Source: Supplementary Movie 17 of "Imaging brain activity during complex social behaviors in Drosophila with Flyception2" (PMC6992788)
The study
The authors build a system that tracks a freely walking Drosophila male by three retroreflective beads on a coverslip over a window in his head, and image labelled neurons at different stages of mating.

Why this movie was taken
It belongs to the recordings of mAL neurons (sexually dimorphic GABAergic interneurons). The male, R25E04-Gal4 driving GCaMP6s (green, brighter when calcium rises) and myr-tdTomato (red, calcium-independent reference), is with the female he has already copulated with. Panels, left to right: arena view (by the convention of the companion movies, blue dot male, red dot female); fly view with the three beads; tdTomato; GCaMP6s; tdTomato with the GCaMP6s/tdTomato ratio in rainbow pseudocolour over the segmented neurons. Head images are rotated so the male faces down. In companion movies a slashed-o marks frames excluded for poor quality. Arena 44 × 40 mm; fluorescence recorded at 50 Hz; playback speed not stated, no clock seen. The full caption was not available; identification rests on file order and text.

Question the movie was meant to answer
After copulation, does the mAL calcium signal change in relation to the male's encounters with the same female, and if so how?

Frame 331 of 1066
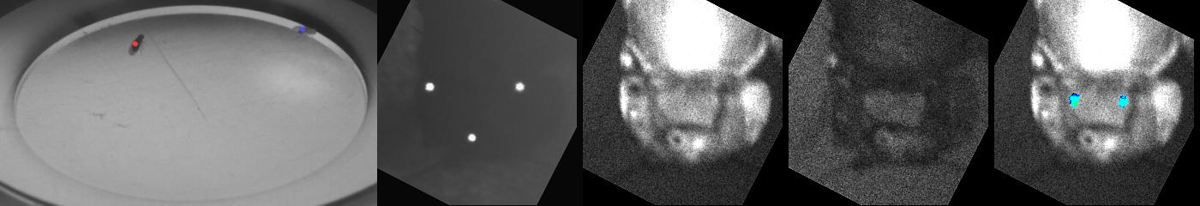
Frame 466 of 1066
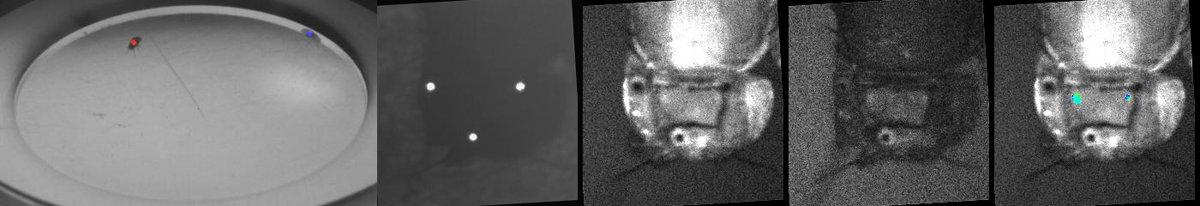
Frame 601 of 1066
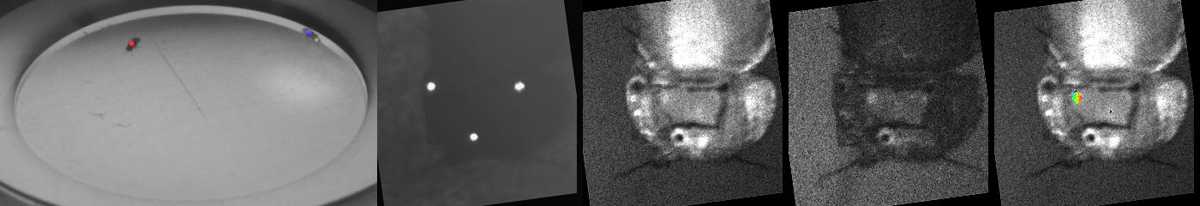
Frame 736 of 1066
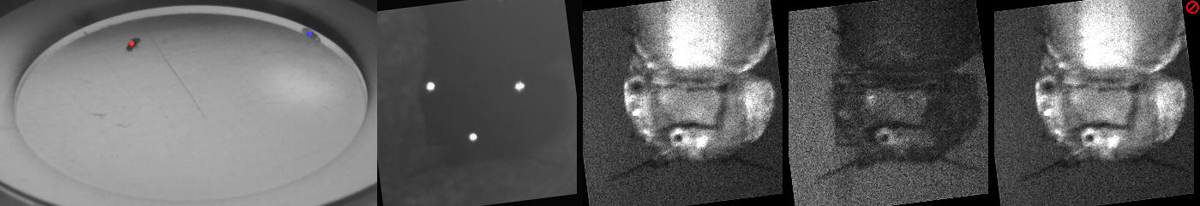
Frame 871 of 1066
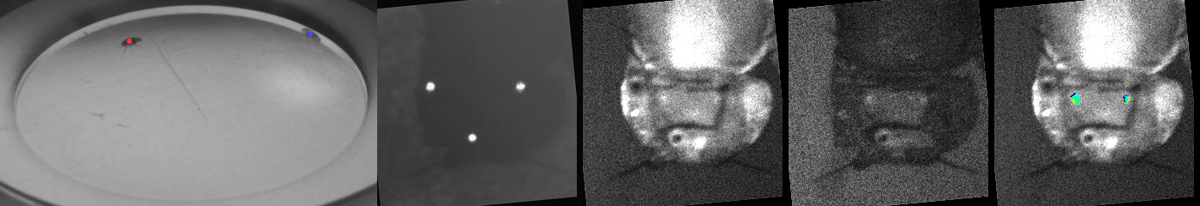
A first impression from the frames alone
Slow one-sided mAL calcium ramp and plateau at rest, without contact. Seen: the GCaMP6s/tdTomato ratio goes from low in the scale (frames 396-487) to mid-high (579, 601, 700, 731, 761), with a compact bright GCaMP6s spot. The male is still and the female is nearly half the arena away. Earlier notes put the ratio gain at about a third, with tdTomato nearly level and no comparable climb opposite. Known: mAL is usually described as driven by foreleg pheromone taste, which is impossible at this distance. Inference: mAL may carry slow tonic activity linked to internal state, controlled separately on each side. Local focus change or an effect of prolonged illumination on a still fly remain alternatives.

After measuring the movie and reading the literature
Courtship-brake neurons brighten on one side, uncued
In a mated male fly sitting still far from the female, a small group of courtship-inhibiting neurons on one side of the brain brightens over about five seconds and partly fades again, with no visible trigger, while the other side rises only a little and later.

The decisive control is missing: there is no GFP recording of mAL neurons, and the one GFP movie opened (P1 neurons) has no resting stretch. What follows is therefore two events in two movies, not a rule.

mAL neurons are inhibitory cells that oppose the P1 courtship neurons and are driven by pheromone-sensing taste cells. In Movie 17 a mated male visits the female near frame 95, leaves, and parks far away. The first reader saw the mAL signal on one side climb while he sat there.

The climb is in the pixels. Left GCaMP contrast over mid-brain goes from 20 to 51.5 and back to about 30, while tdTomato contrast stays at 33-40. Two windows with nearly the same head geometry, 430-459 and 730-759, differ by 29 grey levels in left green, with red slightly lower. Light rises in every ring around the spot. It is a hump of about 9 s of real time, from the half-speed legend, starting about frame 410-450.

Some measurements go the other way. Bead geometry correlates with the signal, smooth nuisance traces fit 75% of it, sharpness falls through the recording, and green background drifts by up to 5 levels. The GFP control swings as much as this hump, though both sides together: its slow left-right asymmetry is 0.09 against 0.20 here.

Among five mAL movies, only two have a male resting far from the female, and both show a one-sided rise. In Movie 15 it is the right side, 92.7 to 117 with red level, at steady head geometry and sharpness, before he approaches; red contrast there rises by 4-5 levels against 26 in green. Movie 14 is one-sided with the female close; Movies 13 and 16 are not.

One-sidedness is softer than claimed. In Movie 17 the right cluster has almost no tdTomato contrast, its mask is often missing, and it rises later as the left falls. Separate control of each side, and any link to internal state, are untested.

The paper holds much of the principle: mAL active in naive flies, diverging left and right traces, and peaks up to about 11 s after closest approach (Fig. 3). The peak here comes about 12 s after, so a slow post-visit response is as live as ongoing activity. Female movement until about frame 480 overlaps the onset, so sight is open too. Supplementary Fig. 11 could not be opened.

I conclude: probably genuine calcium, a new instance of ongoing or delayed mAL activity. New is only that it can rise on one side, at rest and without contact, in two recordings.

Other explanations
1. Focus or head-tilt artefact (about 15%). For: signal correlates with bead geometry, nuisance traces fit 75%, sharpness differs between matched windows, and the GFP control's normalised ratio swings 26-28% in a walking male, as large as the 28% here. Against: matched-geometry gain of 29 levels with level red; all rings rise; sharpness declines steadily while the signal rises and falls (rho -0.05); GFP swings are mostly bilateral; the Movie 15 event occurs at steady geometry and sharpness.
2. Long illumination (about 3%). Against: the signal falls again while imaging continues; Movie 13 stays flat; the paper reports no detectable bleaching. Not tested directly.
3. Display or masking effect (about 2%). For: mask area varies, background drifts. Against: fixed regions on the green panel show the hump; drift is at most about 5 of 30 levels.
4. Bilateral response seen on one side because the right cluster is weakly visible (about 40%; rivals one-sidedness, not calcium). For: right tdTomato contrast near zero, right rises later. Against: right green rises after left has fallen, and Movie 15 is dominated by the other side.

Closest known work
Nearest: PMC6992788 (opened), the source: mAL activity in naive flies, variable time to peak and side-specific traces. Left as new: a one-sided rise in a resting male with no contact during it, counted in 2 movies. PMC4695383 (opened): mAL is activated by stimulating M and F pheromone cells and inhibits P1; evoked only in the passages read. PMC12483593 (opened): SIFaR acts in mAL with experience-linked plasticity; mAL calcium did not change on SIFa stimulation, and basal calcium is described as low; no left/right comparison in the passages read. PMC11604218 (opened): activity mapping by hr38 RNA; no mAL passage came back. Searches for spontaneous, one-sided or lateralised mAL activity found nothing closer, but cover only titles and abstracts of open papers.

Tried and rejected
Overlay colour alone was rejected as evidence because mask area and exclusions vary. The seven-trace regression counts against the finding at face value but is not decisive, since smooth traces fit any hump. A bright glint on the male's body did not track the signal (rho -0.04). The female's movements did not time the rise: she is almost motionless during most of the climb, though she moved on and off until about frame 480, which overlaps its onset, so sight of her movement is not excluded. A resting stretch in the GFP control was sought and none exists. Supplementary Fig. 11 was requested and is not available.

